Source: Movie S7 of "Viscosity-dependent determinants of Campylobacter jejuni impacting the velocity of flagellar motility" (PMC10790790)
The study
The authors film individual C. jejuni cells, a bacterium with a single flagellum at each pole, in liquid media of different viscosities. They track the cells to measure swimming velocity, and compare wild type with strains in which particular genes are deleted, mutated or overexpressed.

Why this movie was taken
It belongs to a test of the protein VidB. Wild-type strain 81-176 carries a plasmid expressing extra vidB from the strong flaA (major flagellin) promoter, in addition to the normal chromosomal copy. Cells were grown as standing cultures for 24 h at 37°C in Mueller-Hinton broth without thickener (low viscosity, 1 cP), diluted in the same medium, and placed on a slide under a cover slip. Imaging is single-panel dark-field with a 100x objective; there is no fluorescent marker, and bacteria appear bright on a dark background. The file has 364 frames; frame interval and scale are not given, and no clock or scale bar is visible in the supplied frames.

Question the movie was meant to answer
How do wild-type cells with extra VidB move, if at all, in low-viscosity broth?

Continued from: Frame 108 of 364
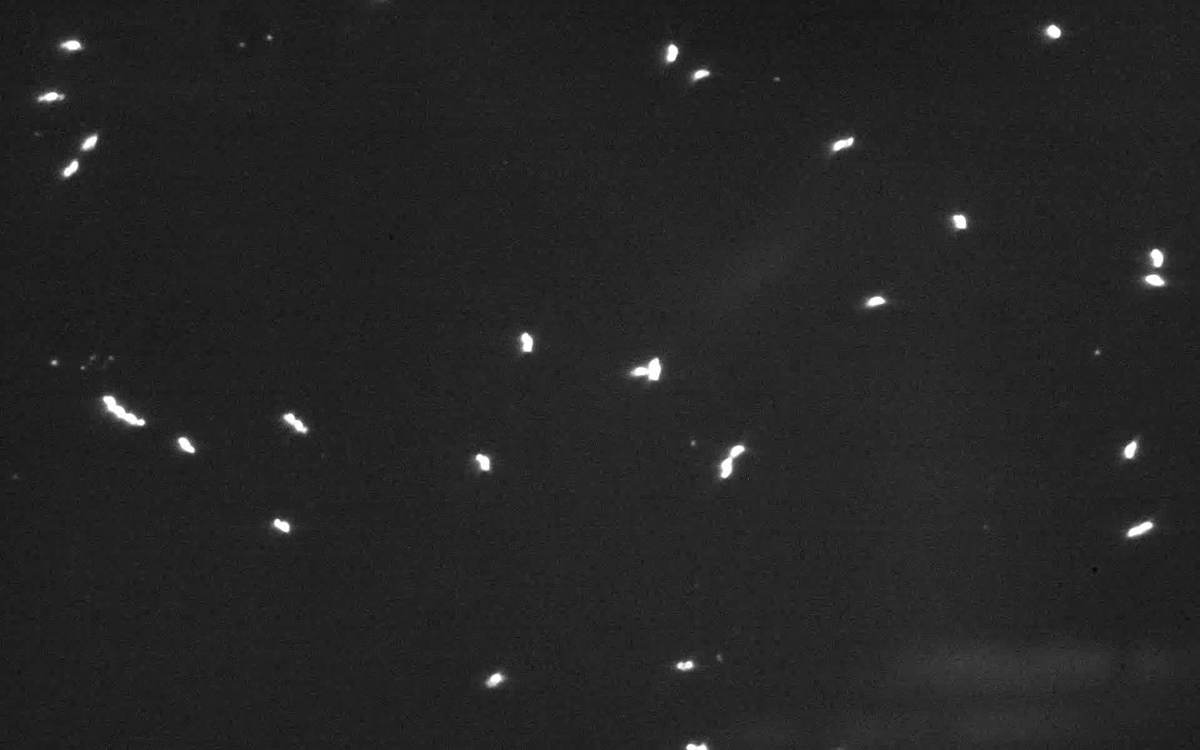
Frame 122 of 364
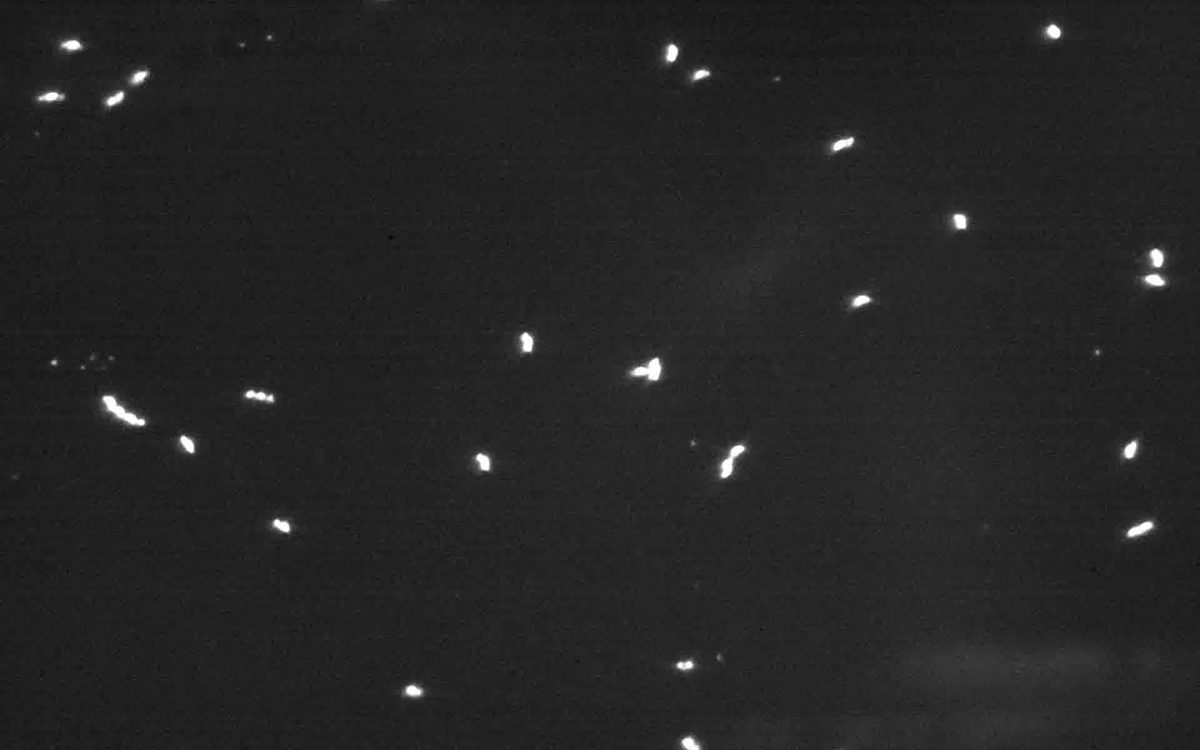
The long rod's thrust falters and recovers without a reversal, so a brief slowing need not come from a completed switch of its motors. It slows to a creep midway, then speeds up with the same pole leading, covering about one and a half body lengths overall. Its axis rocks before settling at a much flatter angle, and its path turns the same way by a smaller amount. Some real steering is therefore mixed with the helical-body wobble. A momentary imbalance between its flagella or contact with the glass could explain both.

The pair and the lower cell keep an even pace and cover nearly equal distances, roughly twice the rod's. The pair holds its spacing as it slips past two still cells, so its flexible link again travels as one unit.

The upper-right cell, nearly stopped before, creeps steadily for under one body length, probably on weak thrust or surface drag. The lower-edge cell abruptly pivots again and stops, strengthening the case for loose attachment. Most others stay fixed.

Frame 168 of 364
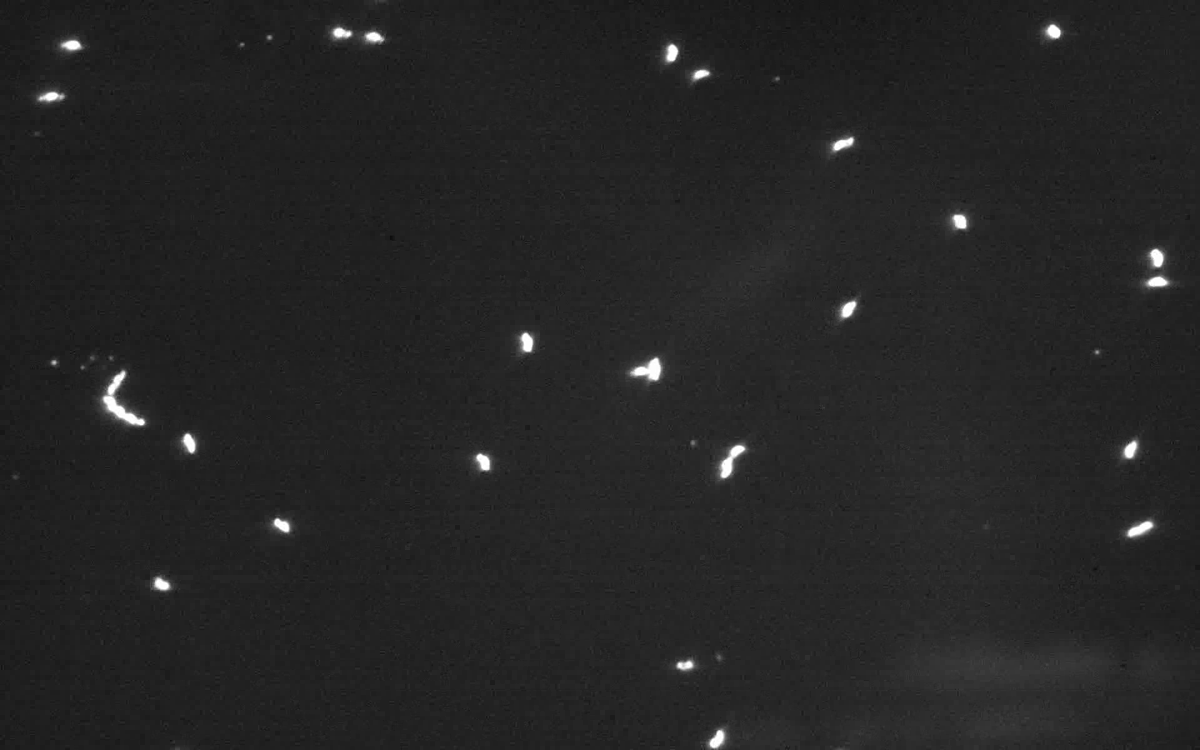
All three motile groups keep the same leading end for this longer interval with no reversal, so cells with extra VidB can sustain one motor state well past the earlier short runs. The lower cell makes the longest run so far, about thirteen body lengths at a fairly constant pace on a gently curving path.

The long rod steers through a left-hand arc, its axis and path turning together by roughly 75°. It slows in the second half before one pole meets the end of the stationary spiral chain, which does not move. Since slowing starts before contact, weaker thrust or drag from the glass is likelier than collision.

The pair and the lower cell curve right, so circling near the glass still lacks one shared sense. The pair folds midway and stops dead for several frames, as still as the attached cells, then reopens and runs on in much the same direction. A flexible joint would allow the fold; such complete stillness suggests that the glass briefly held the pair.

The lower-edge cell jumps about a body length and stops, further supporting loose attachment. The upper-right cell mostly pivots and barely advances; most others stay fixed.

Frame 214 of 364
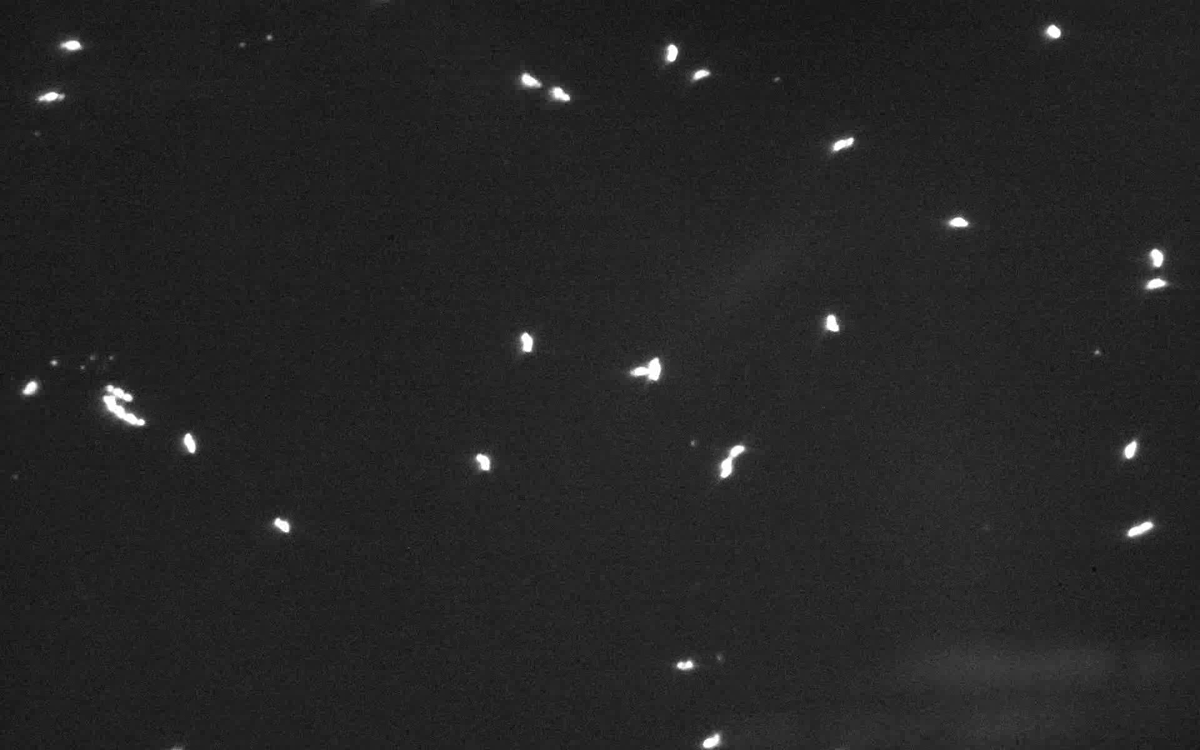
The long rod, still held up at the spiral chain, swings about rather than swimming free, probably because its motors keep pushing while contact limits forward travel. It slides down over the chain's upper end, lies across it, and folds round by about 80° until it points alongside; it then shifts back by about half a body length. A motor switch could start that backing, but a tangled flagellum or adhesion could also hold and turn it. The chain does not yield, so it is probably stuck to the glass.

The lower cell keeps an even pace for about thirteen body lengths without reversing, its path bending smoothly right by about 90°, as surface-guided circling predicts. The pair stops completely for about ten frames: its leading member backs toward the trailing one, which edges forward, and they stay folded. The leader then pulls out first, the spacing is restored and they speed away in the same direction, also curving right. This again suggests a flexible link, with the leader's thrust briefly reversed.

The upper-right cell creeps and pivots, while another cell near it only turns in place; most others stay fixed.

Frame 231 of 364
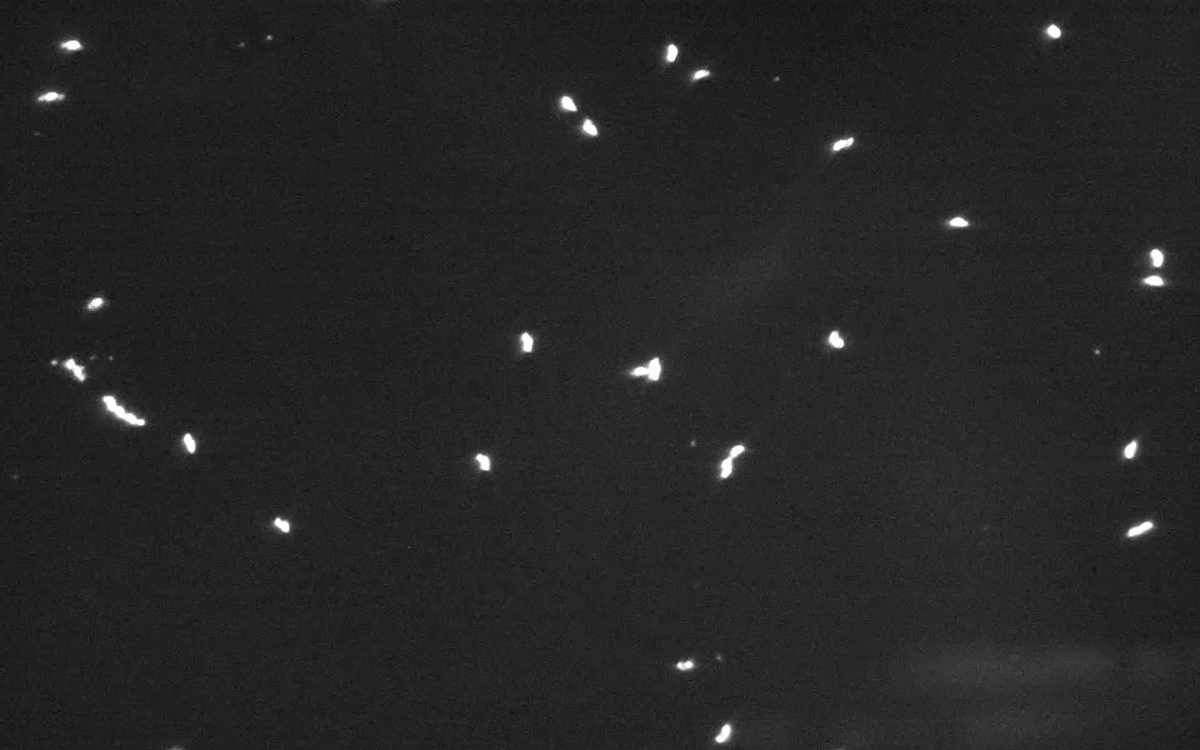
The long rod frees itself from the spiral chain by continuing to back out, with the end that had trailed in its approach now leading. This favours a motor switch over lasting adhesion, and makes any flagellar tangle temporary. It slides back, almost stalls at the chain's tip while its axis rocks, then speeds up as it clears the tip, and its axis swings by more than 45°. The pivot probably reflects thrust against one point of contact. The chain stays put, so reversal lets this cell escape an obstacle it could not push aside.

The lower cell, now near the left edge, runs five or six body lengths past still particles at an even pace, without reversing. The pair slows and halts as its upper member pivots and closes in, then restores its spacing and swims on, its line turned about 25°, repeating the flexible-link pattern.

The lower-edge cell shifts and tilts again, and a cell right of centre creeps late on; most others stay fixed.

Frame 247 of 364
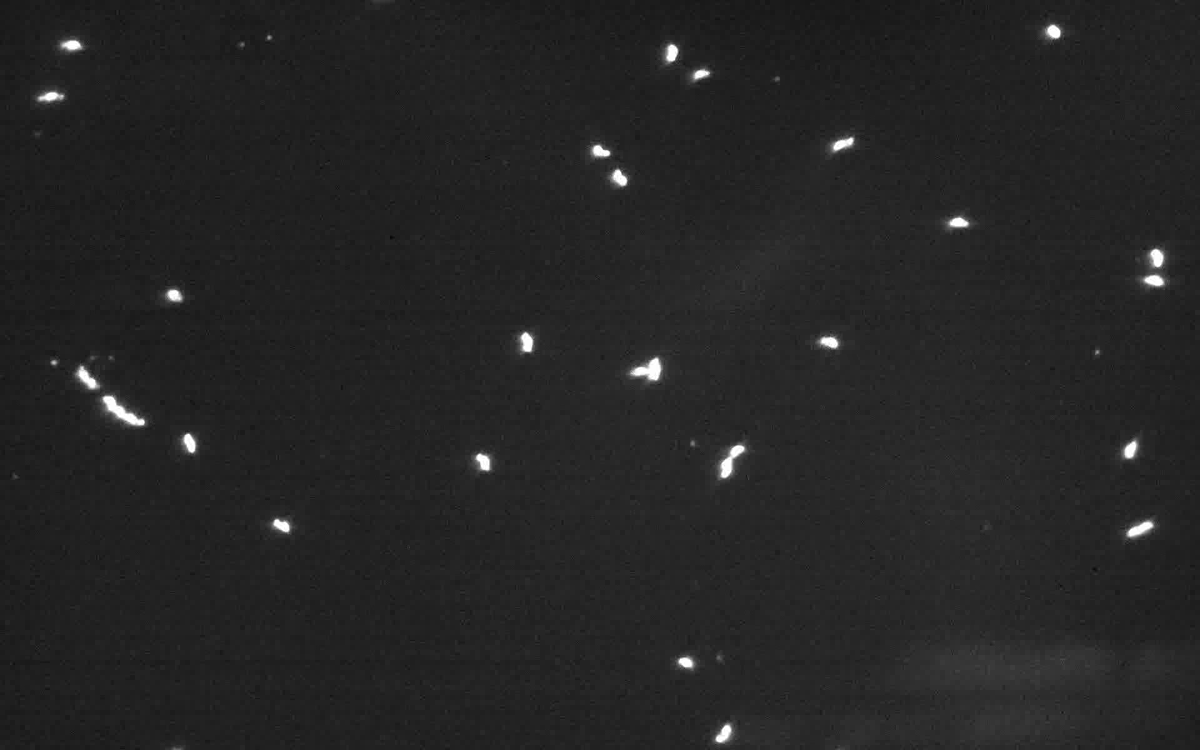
The long rod reverses again, showing that its motors still switch once it is clear of the obstacle. It backs away by about one body length, turns back with almost no dwell, and swims the other way for about one and a half body lengths, returning to the chain's tip. Its axis tilts only modestly, so this is another true reversal, and it happens away from the chain, strengthening the motor-switch reading. The previous escape was therefore only temporary.

The lower cell covers about four body lengths without reversing. Its path and axis bend right together by about 40°, extending its long rightward curve and supporting circling near the glass.

The pair swims about three body lengths, then halts while its upper member pivots. Unlike earlier stalls, its spacing holds, so folding is not needed for a stop; balanced thrust or a surface snag could explain it.

The cell right of centre turns steadily counterclockwise through more than half a circle while its middle moves out and back by less than a body length. A cell held near one point and spun by a flagellum would turn this way, keeping one sense, whereas Brownian rocking would not, so its motor is probably working. Most others stay fixed.

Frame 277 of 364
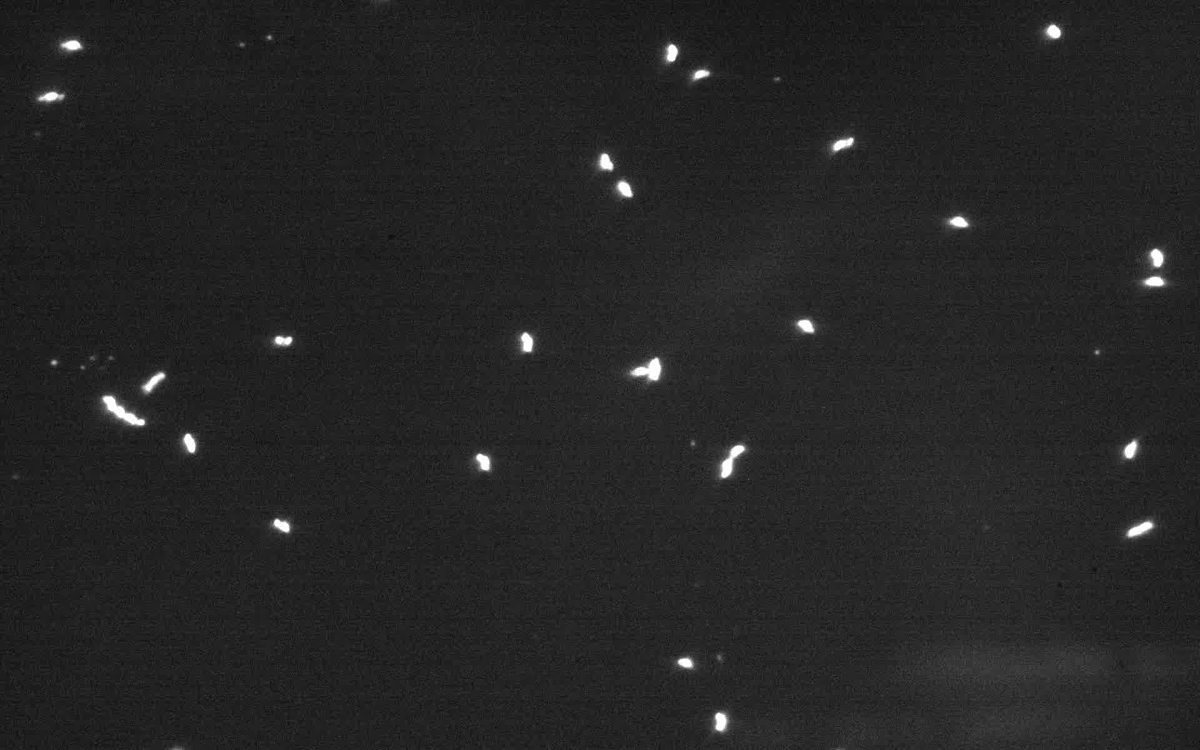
The long rod now gets past the spiral chain by swimming around its tip, so contact need not trap a cell whose motors keep pushing. It meets the tip, slows while swinging across it, then speeds up with the same end leading. Its axis turns about 95° in all, and the swing continues after it clears the chain, so contact alone cannot explain the turn; circling near the glass probably adds to it. Finally it slows and backs up by less than half a body length along its axis, probably a new motor switch.

The lower cell runs over five body lengths, but nearly straight and slowing steadily to about a third of its starting pace. Its rightward circling is therefore not constant, and weakening thrust or closer contact with the glass could explain the slowdown.

The pair stays halted, folds, then reopens and moves off with its lower member leading, again like a flexible link. The cell right of centre stops merely pivoting and covers over one body length before halting, supporting a working motor on a lightly held cell. The lower-edge cell jumps again; most others stay fixed.

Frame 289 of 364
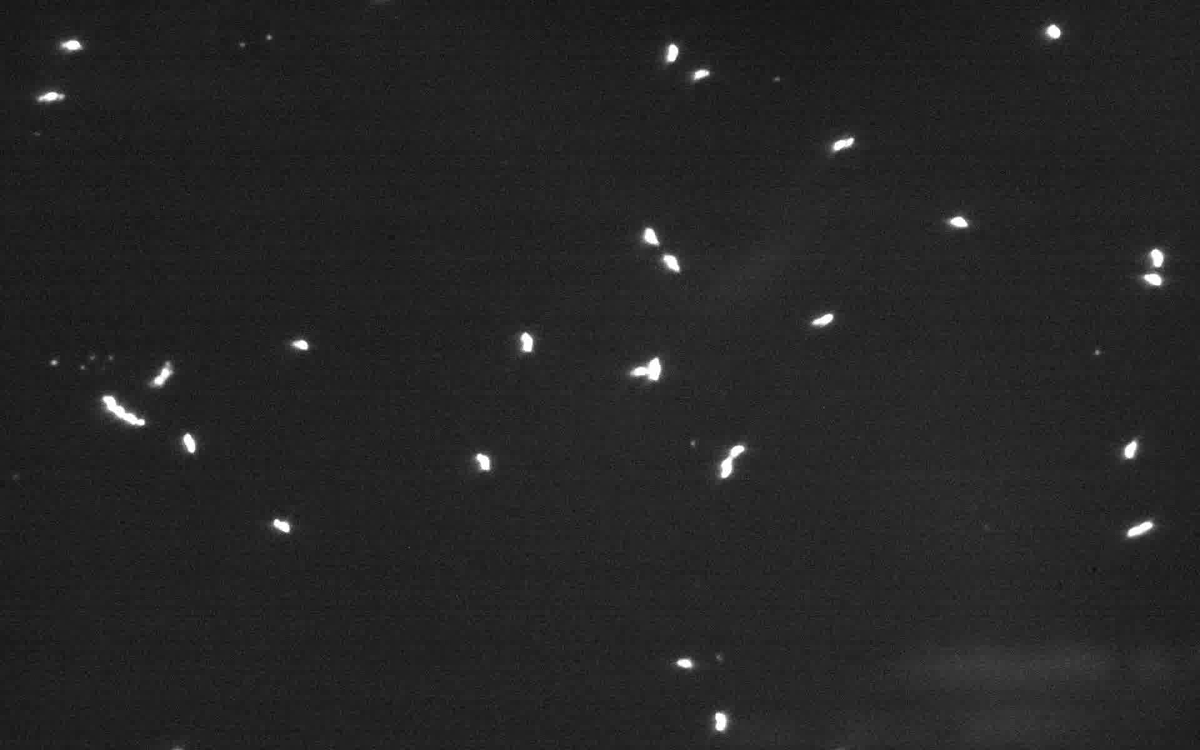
The long rod switches direction again, this time at the chain itself, so meeting an obstacle need not leave a motile cell trapped. It backs about one body length into the spiral chain, touches it, then withdraws a little farther along the way it came, with almost no dwell. Its axis tilts and swings back but never turns end over end, so the leading pole has changed. The backing seen earlier was therefore a true reversal. The second switch may have been triggered by contact or come by chance; rebound is unlikely, because without thrust a cell this small stops almost at once.

The cell right of centre stays still for half the interval, then pivots strongly and runs off. Its outline changes from compact to elongated, probably as a tilted cell held at one pole comes free and lies flat.

The pair cruises steadily for about three or four body lengths without folding. The lower cell only creeps, still weakly driven or dragging on the glass. Most others stay fixed.

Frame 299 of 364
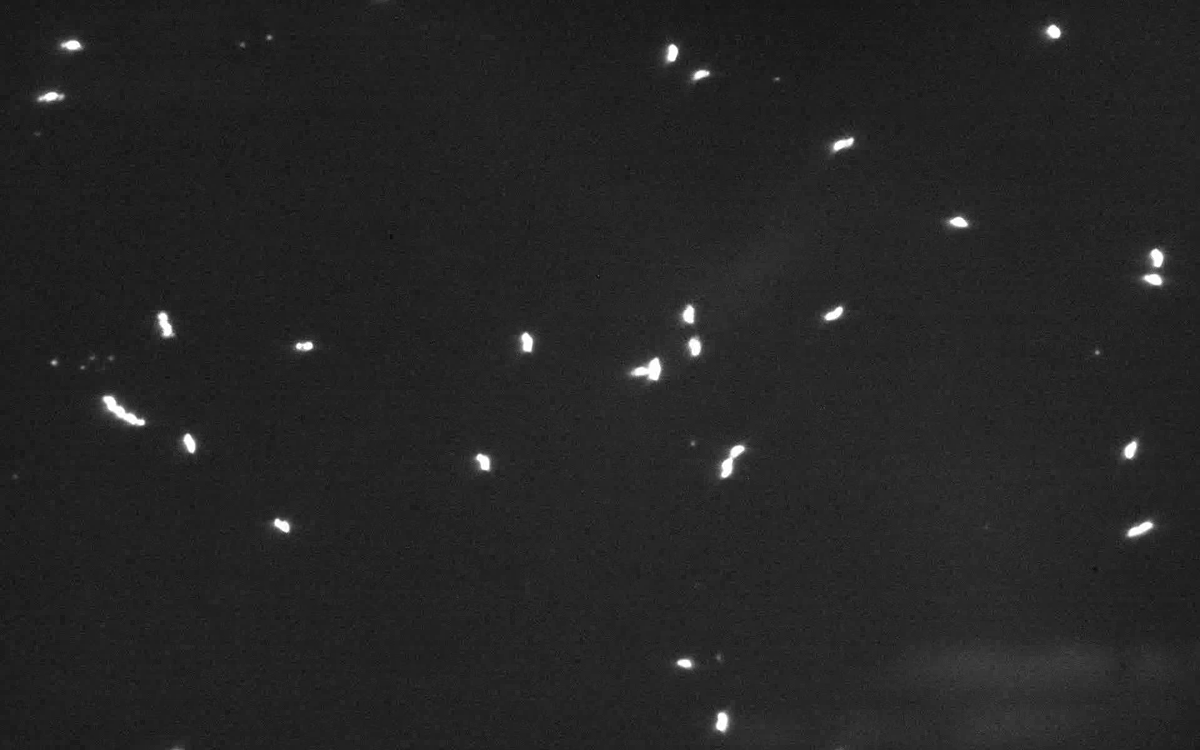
The long rod turns its latest reversal into sustained swimming away from the spiral chain. It covers nearly two body lengths at a fairly even pace with the same end leading, so its flagella have settled into one motor state. Its path bends left while its axis swings about 60° the same way, which fits steering by the nearby glass more than wobble alone.

The pair swims farther, roughly four body lengths, and curves right by about 30°. Its line turns with its path while its spacing holds, so the proposed flexible link can stay extended under steady thrust. As before, the opposite turns rule out one shared surface-guided sense.

The cell right of centre advances only about half a body length before rocking in place, so its release was brief, probably because it caught the glass again. The lower cell barely advances, but its outline goes from compact to two-lobed, suggesting a still-turning motor on a snagged body. Most others stay fixed.

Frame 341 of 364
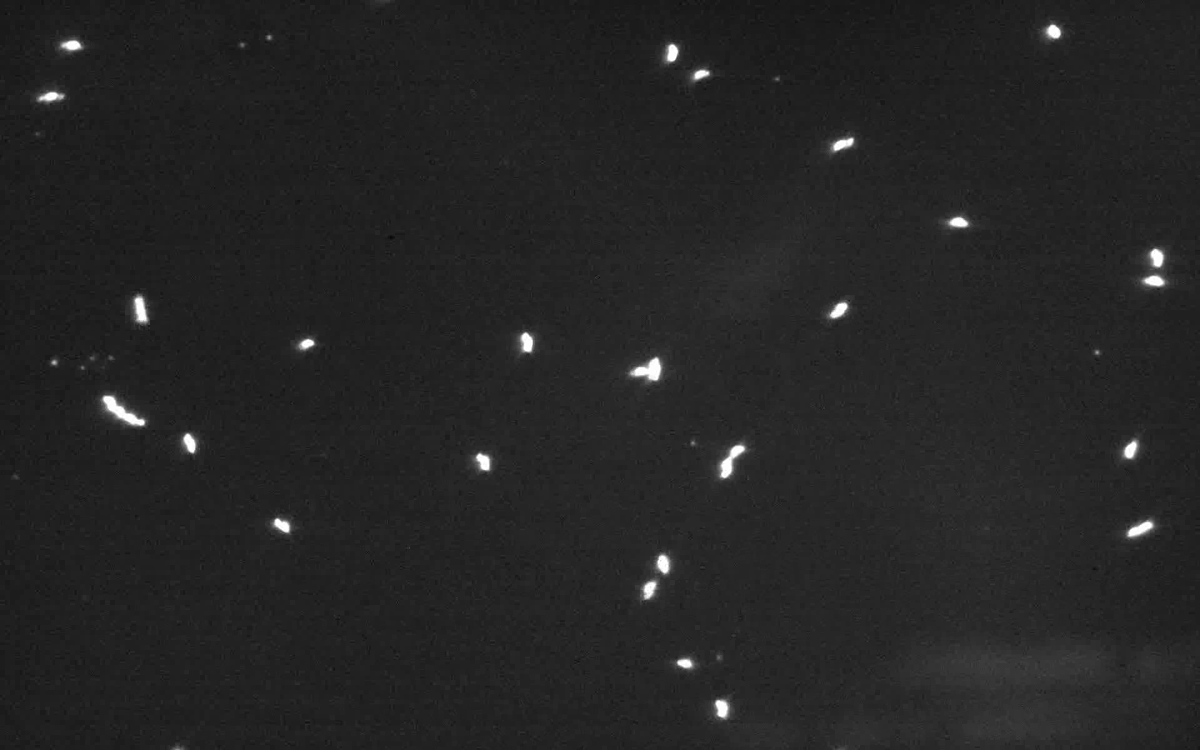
The long rod's run away from the spiral chain fades, and then its motors switch twice, so cells with extra VidB can reverse in quick succession with no obstacle nearby. It swims about one and a half body lengths, stops dead for several frames as if held by the glass, then creeps while its axis rocks. It next backs nearly two body lengths as its axis swings steep, and finally goes forward again by about one length. The second turn keeps nearly the same axis, which marks a true reversal; the first includes a sizeable swing.

The pair covers about ten to twelve single-cell lengths overall, interrupted by another fold. Its leading member stops and backs slightly toward its partner, which pivots crosswise. Their spacing then reopens and they speed off in roughly the original direction, starting to close up again at the end. The leader backs while the partner turns, consistent with a flexible link and opposing thrusts.

The lower cell now only rocks in place, probably snagged, and the lower-edge cell makes another small late jump. Most others stay fixed.

